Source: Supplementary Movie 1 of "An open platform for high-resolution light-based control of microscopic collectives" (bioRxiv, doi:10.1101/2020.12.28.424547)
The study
The authors build a low-cost device, the DOME, in which a camera images light-responsive microagents, software tracks them, and a projector shines coloured patterns back onto the sample in a closed loop. The agents are living colonies of the alga Volvox (species and strain not given; colonies stated as 350–500 µm across), free to move in a small well 1.5 mm deep.

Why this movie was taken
It tests an artificial, projected form of communication. Dim red light covers the whole field, so non-messaging colonies look red on black. Messaging colonies are lit by a projected cyan halo. A few 'seed' colonies start as messaging; the software is set to pass the message to a colony that falls within another's halo. Colours show projected light and assigned state, not a fluorescent marker. Communication range 20 px. Single panel, no printed clock or scale bar. Frame interval not stated for this movie; the device typically takes about 0.25 s per loop. Many file frames are repeats.

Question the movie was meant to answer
Which colonies are red or cyan over time, and how does this relate to their movement and encounters?

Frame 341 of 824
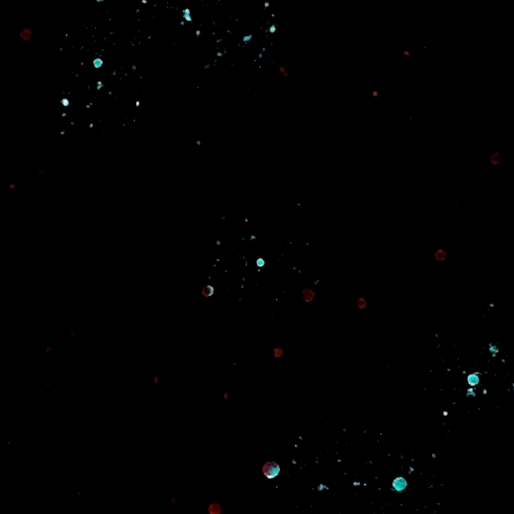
Each Volvox colony is a hollow sphere of flagellated somatic cells embedded in a shared extracellular matrix, with reproductive cells or daughters inside. In Volvox generally, the coordinated beating of the outward-facing flagella drives the colony forward while it spins. Phototaxis needs no central control, because each cell adjusts its own beating as its eyespot turns past the light. Here the colonies supply the movement and the software supplies the message, passing it when swimming brings a colony into another's halo. The test is whether such encounters spread the state. A side question is whether the halo also alters swimming, since Volvox photoreceptors typically respond to blue-green light and hardly at all to red.

The population is now mixed. At least four well-separated colonies sit fully lit within their own halos, whose reach is shown by the small particles lit around them, while most other colonies remain under the dim background light. The file opened with a single lit colony in view among about seven dim ones, so the message has already spread, although seeds outside the view cannot be excluded. Two colonies straddle halo edges, one beside the central messenger and one beside the lowest. Each is bright only on the side facing its messenger, so they are the likeliest next recipients, though partial lighting does not prove transfer. Size differences among colonies probably reflect age.

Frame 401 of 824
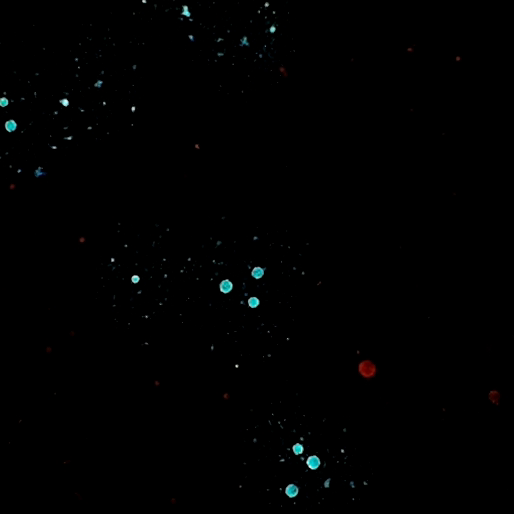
Swimming is now spreading the message. Near the central halo, one colony arriving from one flank and two from the other become fully lit in turn, so one messenger becomes four. Two of the recruits brush past each other and separate, so the message outlasts contact without making them stick. Two more colonies light up on entering the lower halo, and another does when the upper-left messenger approaches it. A colony that meets no halo stays dim.

I called the large lower colony a likely recipient; it was fully lit briefly, then swam out dim, so being lit is not the same as keeping the message. That halo stayed behind as its presumed messenger left the field, so the tracker had probably assigned it to debris.

The colonies also brake as the light arrives. The two entering the central halo from the right fall to about a fifth of their pace, the left-hand recruit to about a third, and the first recruits at the lower halo and upper left to about 40%. They then pick up again while still lit, and the large colony speeds up on leaving. The original messenger, already lit, swims through the same company at an unchanged pace, so crowding alone is an unlikely cause. In other work, V. rousseletii falls to 35–45% of its speed within a second of being lit and recovers in 3–4 s (PMC2920248), because flagellar beating is briefly reversed and then adapts.

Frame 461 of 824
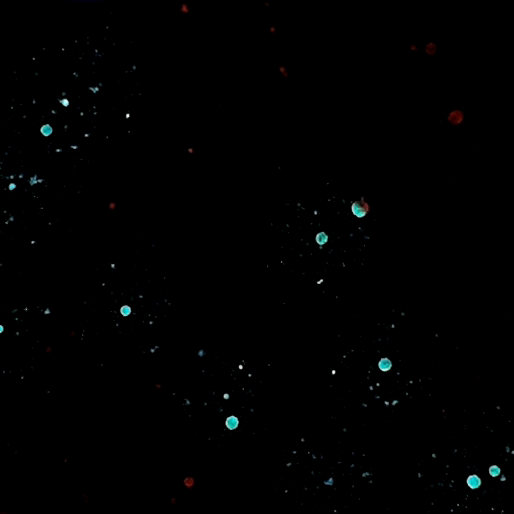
The colonies are now carrying the message outward by swimming apart. The central cluster breaks up into three messengers heading different ways, each inside its own travelling halo, so none needs its neighbours to stay lit. In the lower group, two colonies meet, pass and part; one leaves the field, another heads inward. The third swims toward a dim colony at the edge of the well view, which becomes partly, then fully lit: probably a new recruit.

The large dim colony rises steadily to meet a slower messenger and is half lit on the facing side, so transfer is not yet shown.

One central messenger roughly doubled its pace under constant halo light, which fits adaptation or relief from crowding. However, a dim colony entering from below also slowed, clear of any halo, so slowing needs no blue-green light; swimming up or down in the well could explain it.

Immobile particles still hold a halo at upper left, while the top halo went out, so lit area overstates living messengers.

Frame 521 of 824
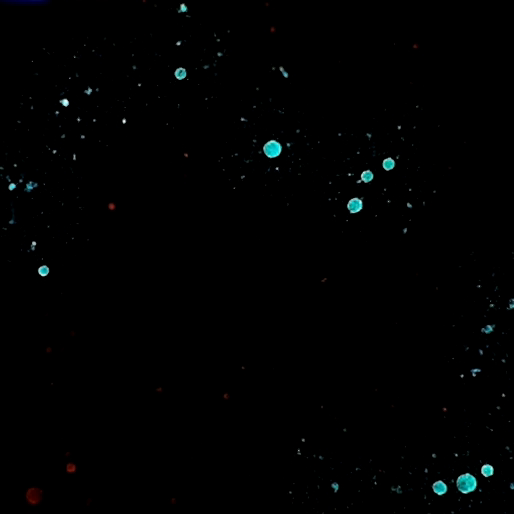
The encounters now give a clear relay as well as a failure. The large half-lit colony did receive the message: it becomes fully lit, then swims well clear of its messenger inside its own halo. Two dim colonies following each other in from the upper right light up in turn. The second stayed dim while close to the newly lit first one, so being lit probably precedes sending by a short lag.

Below, a dim colony lights up as a messenger passes, then swims off dim, having received light without keeping the message. At lower right, the earlier pair leaves and a different trio gathers, including one new recruit, while the left-hand messenger turns back near the field edge.

The large colony falls to about a quarter of its approach pace when first lit, then exceeds that pace under continued light, as adaptation predicts. Both upper-right recruits began slowing before any halo reached them, so light cannot be the only brake, but they slow further once lit, to a third of their earlier pace or less, and the first has since regained most of it. The new lower-right recruit also nearly stops when lit and then recovers. The colony below had slowed in the dark, almost stopped while lit, and swam off briskly once out of the light.

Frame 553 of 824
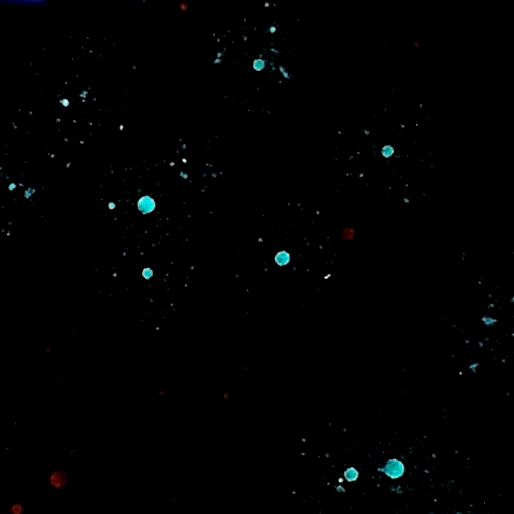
The messengers keep dispersing, but one apparent recruit turns out not to be carrying the message. The first upper-right recruit swims off toward the centre in its own halo, close to the pace it had before being lit. Behind it, the follower brushes past the slow messenger that had lit the pair, also swims toward the centre, and goes dim once clear of both neighbouring halos, while that messenger stays lit in its own. I should correct my earlier note: the follower's lighting did not show lasting transfer. Either it was only lit by its neighbours, or the tracker lost its state during the near-contact.

The slow messenger stays slow under continuous light even after the separation, but it swam no faster while dim, before it was recruited, so its pace is probably an individual trait rather than failed adaptation. The follower more than doubles its speed as it leaves the light, consistent with release from flagellar inhibition. The large upper messenger swims briskly inside its halo, as a colony that has had time to adapt should.

At lower left, two dim colonies meet and pass without lighting: contact without a messenger transmits nothing. At lower right, a lit newcomer enters and meets a messenger; both leave, while the remaining pair swims inward together.

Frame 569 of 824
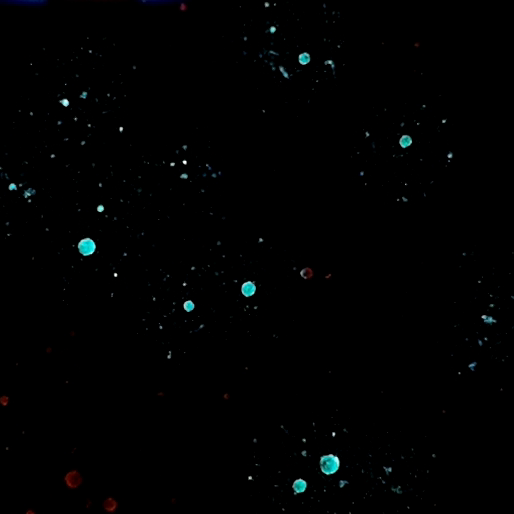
The colonies' swimming is setting up the next possible transfer. The follower, dim since it left the upper-right messenger, closes slightly on the central messenger, which is the first upper-right recruit, and ends with only its facing side lit, at that halo's edge. It can therefore still be reached, but transfer is not shown. It slows by about a third as that side lights.

The central messenger meanwhile converges with the smaller lower-left messenger, roughly halving the gap. Both already carry the message, so their overlapping halos recruit nobody, and neither slows. The large messenger swims away past a small lit body, which sits almost still until the pass and then moves off the same way. That body swam into this place by itself before it stopped, so it is probably a young colony starting to swim again, although flow from the large colony's flagella may have helped.

The dim follower travels about as far as several fully lit colonies, while the upper-right messenger stays slow in its own halo, as it was before it ever carried the message. This again suggests that differences between individuals or in depth outweigh assigned state in setting steady speed. The lower-right pair crosses inward together, the larger gaining slightly, while dim colonies at lower left meet no messenger and stay dim.

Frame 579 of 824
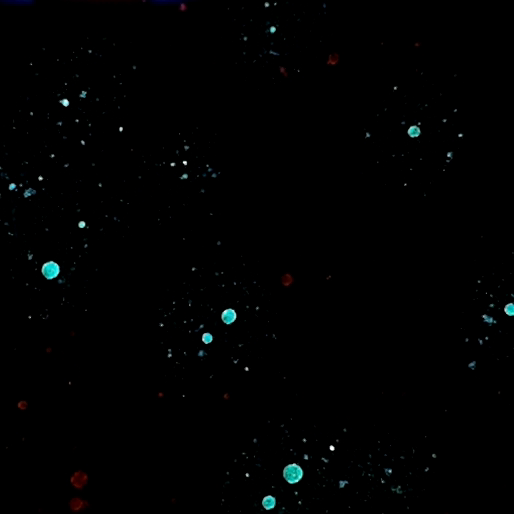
The central pair's swimming has just cost the half-lit follower its chance of recruitment. Both messengers head downward, closing to about half their earlier separation, and the follower trails the nearer one more slowly. It stays half lit for most of the interval, then goes fully dim as the gap widens. Grazing a halo's edge did not convert it, so relative swimming speed helps decide who gets the message.

Near the top, a lit colony swims outward and also goes dim while stationary bodies behind it remain lit. This colony had carried its own halo across from the upper left, lighting particles ahead of it far from any other messenger, so it was a messenger whose state the tracker probably handed to debris. It does not speed up on going dim, as expected of a colony already adapted to the light. The upper-right messenger's halo moves with it, as a true messenger's should.

The small body keeps over half the large messenger's speed as their gap widens, which supports a swimming young colony rather than one carried by flow. At lower left, one dim colony swims briskly up to another that barely moves, so speed differs even without a halo.

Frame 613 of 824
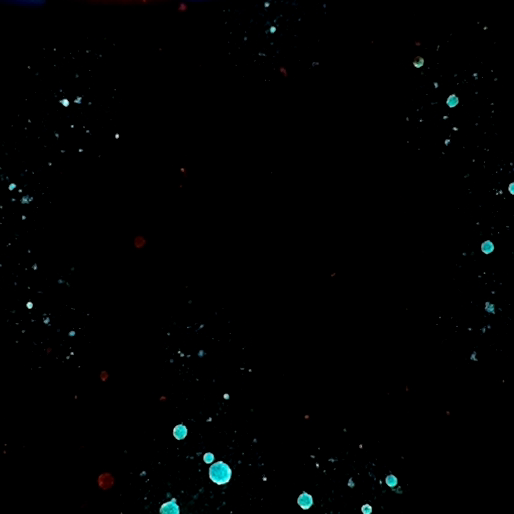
Swimming carries the central pair out of the light and then back into it. The two messengers travel downward together, but shortly before the end the smaller goes dim and the larger stays lit only on its rear side. Their halo stays behind on immobile particles, so the tracker probably handed their state to debris. Both are fully lit again as they meet the large colonies at the lower edge, where re-recruitment and borrowed light look alike for now.

At lower right, a dim colony enters and becomes half, then fully lit, probably a new recruit, and roughly halves its pace as it does. The colony that went dim near the top swims across into the upper-right messenger's halo, is now mostly lit, and also drops to about half its pace. After some thirty frames in the dark it responds to the light again. The follower instead turns away from the pair and crosses the centre briskly, still dim.

The small body at left keeps travelling at a steady pace, with lit particles around it, after the large messenger leaves. This strengthens the case for a swimming young colony, perhaps carrying its own message, although debris nearby also holds a halo.

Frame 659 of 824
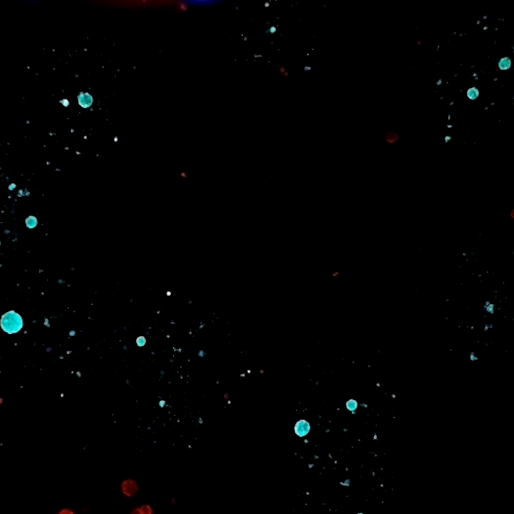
The large lower colony is now acting as a long-distance carrier. It swims away from the group up to the left edge at a brisk pace and stays fully lit after its lit neighbours leave through the lower edge. A small dim colony lights up as it passes, but immobile particles near its path stay lit afterward, so the recruit may be borrowing their light.

Other messages prove fragile. A lower-left colony is fully lit only while the group is close. The lit colony at the right swims inward and goes dim while its halo stays on debris. A lower-right colony partly loses its light, then regains it near a messenger. The upper-right pair meets and parts, both lit.

The follower brakes to about a quarter of its pace at the left as a stationary halo lights it, having sped up earlier on leaving light, and is now starting to recover. The small recruit beside the carrier is likewise slowest while light reaches it and then picks up under continued light. Both had begun slowing beforehand, so light is not their only brake. The carrier shows no such brake, but it was already lit, so adaptation would predict none.

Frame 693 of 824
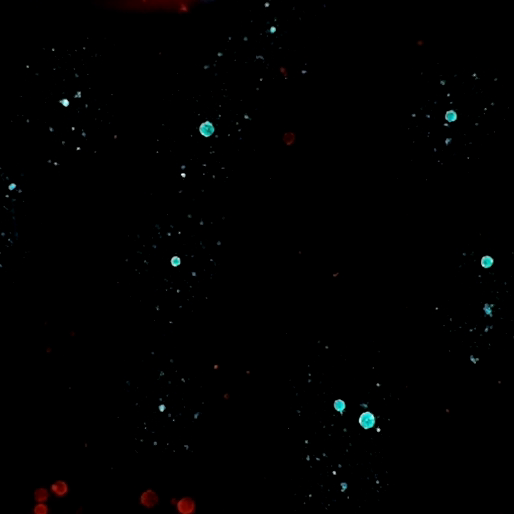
Swimming settles one doubtful transfer and sets up another. The small colony that lit up as the large carrier passed now swims steadily upward in a halo that travels with it, well clear of the halo still fixed on debris behind it. It has also regained the pace it had before slowing. It therefore carries its own message; I was too cautious in suspecting borrowed light. The large carrier has left the field.

The upper-left messenger likewise leaves the immobile lit body and crosses inward with its own halo. A dim colony swims toward it, at first at similar speed and then more slowly, closing most of the gap but still unlit, so dim and lit colonies can swim about equally fast.

A colony entering at the right lights progressively from the side facing a debris-held halo and slows to less than half its pace. It is probably borrowing light, as no halo extends above it, so the braking follows the light rather than the message.

The larger of the lower-right pair curves past the smaller, touching or overlapping it before they part, both lit. Flagella-driven flows may shape that path. The dim lower-left group gathers beyond any halo and stays dim.

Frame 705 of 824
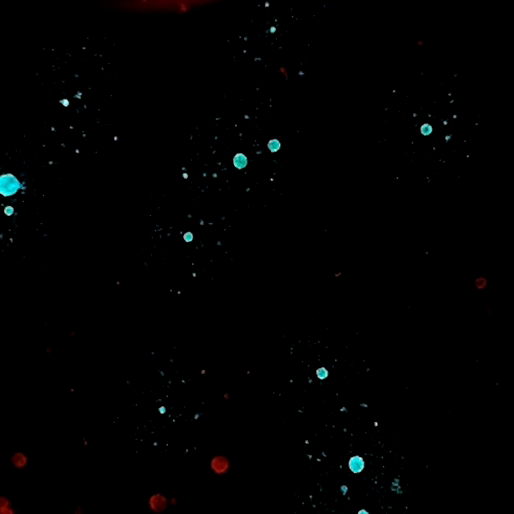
The approaching pair has brought a dim colony into light, and that colony brakes. It swims toward the upper-left messenger, lights first on the facing side, then becomes fully lit. Its drift slows almost to a stop over the same moments, while the messenger keeps its steady pace under constant light. This timing fits weakened flagellar beating as blue-green light rises, although flow from the approaching messenger or a change of depth could also slow it. The colony still lies within the messenger's halo, so transfer is not yet shown.

At the right, the colony beside the debris goes dim just as the debris does, confirming that its light was borrowed. It speeds up as the light goes, the reverse of its braking on entry. The lower-right pair swims apart, both staying lit as their illuminated surroundings spread, so each probably carries its own message. Two lit colonies, one very large, enter at the left beside a debris-held halo; their own state is unclear. The dim lower-left group disperses, still unrecruited.

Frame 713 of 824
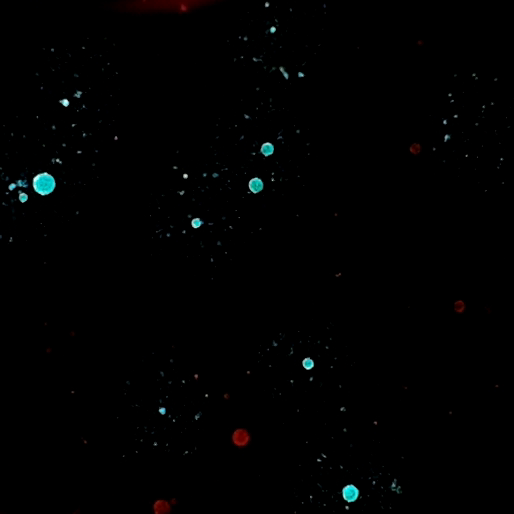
The message is spreading in one place and being lost in another. The colony that braked near the upper-left messenger now probably carries its own message, because particles on its far side are lit beyond its neighbour's reach. It barely drifts while the messenger swims around it about four times faster. The messenger has been lit for much longer, so adaptation could explain why two lit neighbours behave so differently.

The upper-right messenger loses its state. It swims steadily on as its halo shifts onto debris, and goes dim without speeding up. After so long in the light, this is what an adapted colony should do, so it does not argue against a light response.

The lower-right messengers are now far enough apart for a dark gap to open between their halos, confirming that each carries its own message. At the left, the very large colony swims in past immobile debris and the lit area's leading edge advances with it, so it is probably a messenger too. A dim colony at the bottom travels about equally fast, so steady swimming again seems largely independent of assigned state.

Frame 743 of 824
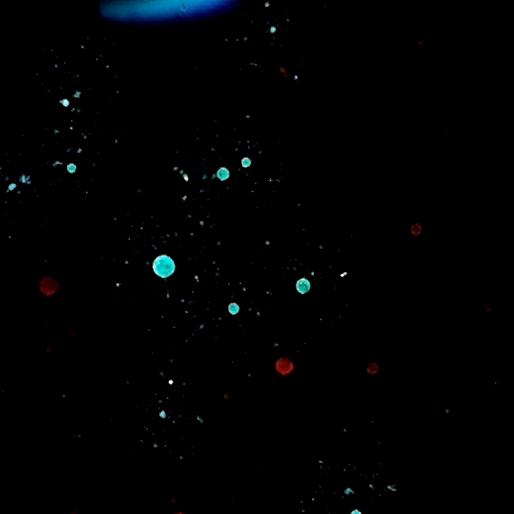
The messengers are converging on the centre while a near recruit is missed again. The very large colony swims in from the left edge, far from the debris-held halo, and its lit surroundings travel with it, confirming that it is a messenger.

Near the bottom, a dim colony swims up behind a smaller messenger until its facing half lights. It then slows to about half the messenger's pace, loses most of the light as the gap widens, and recovers its speed. That order fits weakened flagellar beating under blue-green light, then release, though turning or a depth change could also explain it.

The colony that braked earlier gradually resumes swimming while fully lit, as adaptation predicts. It stays lit as its original messenger departs, supporting its own message, although a third messenger passes close by, nearly touching it without slowing.

At the right, the colony that lost its state is briefly relit, then goes dim without a clear change in pace; it was probably borrowing the debris halo's light. It had been dim for only a few frames after long illumination, so it may still have been adapted.

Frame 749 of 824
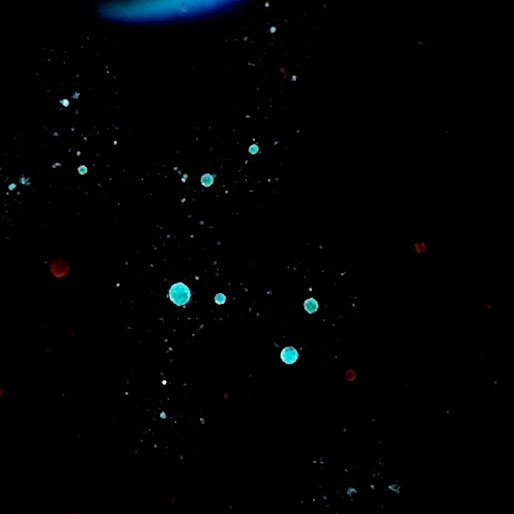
The dim colony that stalled behind the smaller messenger now brakes again when light reaches it, probably a repeatable response in this individual. It is swimming upward briskly as another messenger comes down to meet it; its facing half lights, and its next advances shrink to about a quarter as it becomes fully lit. The oncoming messenger keeps its pace under constant light. In other work, Volvox cells weaken or redirect flagellar beating as blue-green light rises, then adapt, which fits both behaviours. Flow from the approaching messenger or a turn out of the imaging plane remains possible.

Transfer is not shown: no newly lit particles appear on the colony's far side, and a second dim colony swimming toward it stays dim.

Elsewhere, the upper pair roughly doubles its separation with both still lit, while the very large colony and the small messenger halve theirs, which recruits nobody. Dim colonies at both flanks swim at speeds similar to several messengers, so assigned state alone still does not set pace.

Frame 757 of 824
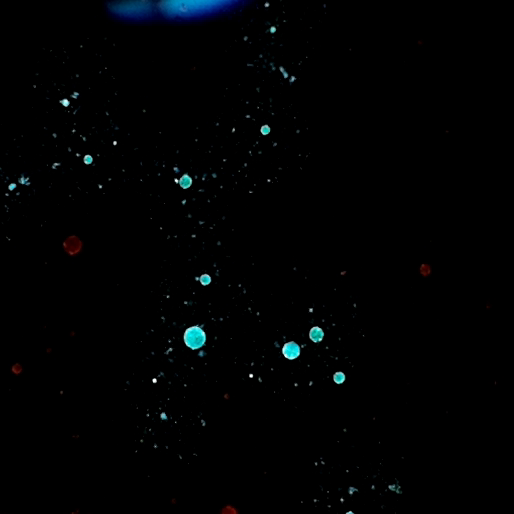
The message now probably passes into the colony that braked, and the dim colony swimming toward it brakes too when light reaches it. This second colony lights first on its upper side, facing the group, then fully. Its successive advances fall to about a quarter, while the oncoming messenger and a dim colony on the left keep their pace. Two colonies now brake on being lit, which fits weakened flagellar beating as blue-green light rises. Crowding or a turn out of the imaging plane remains possible.

The first braked colony still barely moves under continued light, so it shows little adaptation yet. Particles on its far side have lit up, apparently beyond its neighbours' reach, suggesting it now carries its own halo. The second colony has no such sign, so it may only be borrowing light.

The very large colony swims past the small messenger and they part, both lit. The upper pair keeps separating, and debris ahead of the leading messenger lights as its halo travels with it.

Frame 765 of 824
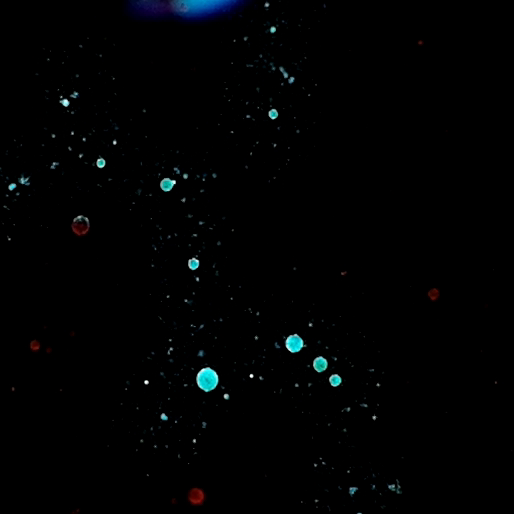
The message has now probably passed to the second braked colony. Particles on its outer, lower-right side light up, apparently beyond the oncoming messenger's reach, so borrowed light now looks less likely. The relay probably grew by two in this cluster.

Both recruits still barely drift under continued light, showing little adaptation so far, while the messenger swims between them at an unchanged pace. Because it shares their crowding, crowding alone cannot explain their slowness. Weakened flagellar beating after the rise in blue-green light still fits, with the messenger perhaps already adapted, but individual differences or swimming direction could also contribute.

At the left, a large dim colony swims up toward a small messenger until its facing side lights. It slows only slightly so far, and transfer is not shown.

The very large messenger swims downward briskly; a small immobile body lights in its path, more likely debris than a recruit. Three dim colonies elsewhere keep swimming at comparable speeds.

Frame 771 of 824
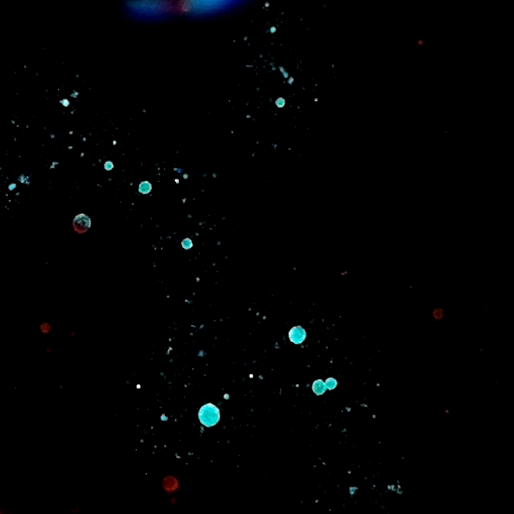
A third colony now stalls as light reaches it. The large dim colony at the left barely advances while its lit region spreads from the facing side across more than half its body. Unlit colonies meanwhile travel roughly eight times as far. No neighbour is within about three of its own diameters, so crowding is an unlikely cause. This strengthens the case that rising blue-green light weakens flagellar beating, although a turn out of the imaging plane remains possible. Its lower side is still dim, so transfer is not shown.

In the lower group, the messenger swims down beside the second recruit until they touch or overlap, without losing pace. That recruit drifts slightly toward it, perhaps through flagella-driven flow. The first recruit now creeps upward at roughly 40% of the messenger's pace, possibly an early sign of adaptation.

The small body beside the very large messenger stays put as the colony passes, supporting debris. Above, one messenger swims steadily toward another; both are already lit, so their meeting would recruit nobody.

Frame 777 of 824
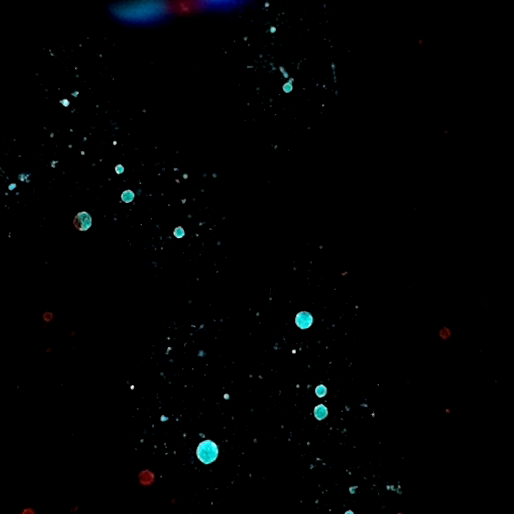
The first recruit in the lower group is now recovering its swimming under continuous light. Its steps lengthen from roughly 40% to about 80% of the nearby messenger's pace, strengthening the adaptation explanation, although a gradual turn into the imaging plane could look similar. The second recruit stays at about half that pace. It drifts into the space behind the messenger as they part, perhaps drawn by its wake, so touching has not stuck them together.

The large left colony still hardly moves. A second messenger swims toward it, and the lit region shifts from its upper side to its right side and widens. Light that follows the neighbours' positions is probably borrowed, and the far side remains dim, so transfer is still unproven.

The very large messenger keeps descending briskly, but a dim colony below swims sideways past its halo and stays dim: an approach without recruitment. The left-hand messengers converge, both already lit.

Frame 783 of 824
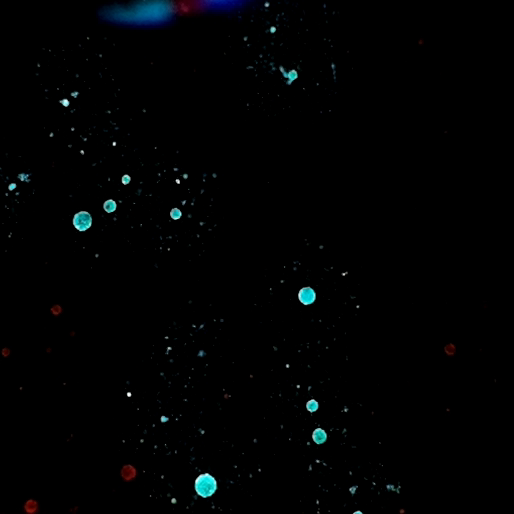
Both recruits in the lower group have now recovered their swimming under continuous light, as adaptation predicts. The first holds the nearby messenger's pace while swimming the opposite way, and particles ahead light up far beyond the others' reach, confirming that it carries its own message. The second nearly doubles its steps, from about half to almost 90% of the messenger's pace, and veers away as their gap widens. My wake explanation therefore looks weaker; its own flagella are probably driving it, though turning into the imaging plane could contribute.

At the left, the large colony becomes fully lit as a messenger closes in, but still barely moves. Its neighbours could supply all this light, so transfer remains unproven.

The dim colony beside the very large messenger catches light briefly on its near side, then swims off dim: a grazing encounter without lasting recruitment. The immobile body behind that messenger goes dim as it leaves, supporting borrowed light.

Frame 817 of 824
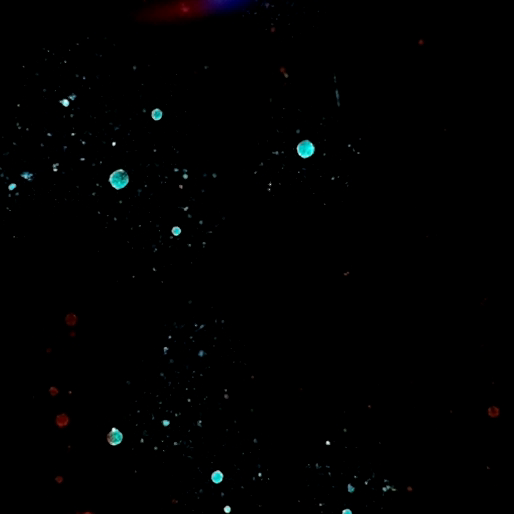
The large left colony has regained its swimming and now probably carries its own message. It barely moves as a smaller messenger brushes past, touching or overlapping it. Its steps then lengthen under continuous light almost to the pace it had before being lit, as adaptation predicts, until it sits lit beyond the likely reach of its neighbours' halos. The smaller colony stays lit near it but goes dim as they separate, with no obvious burst of speed, as expected of a colony long adapted to the light. It lost its message, perhaps through a tracking mix-up at contact.

At lower left, a dim colony swims inward and lights first on the side facing a halo held by debris. Its advance shrinks to about a quarter while other swimmers keep their pace, again fitting weakened flagellar beating as blue-green light rises. It also meets a small drifting body, so contact could contribute, and its own message is unproven.

The first recruit swims briskly upward with its halo. The very large colony and then the lower group's original messenger leave through the lower edge, still lit when last visible. The second recruit follows downward at full pace, still lit and still in view.

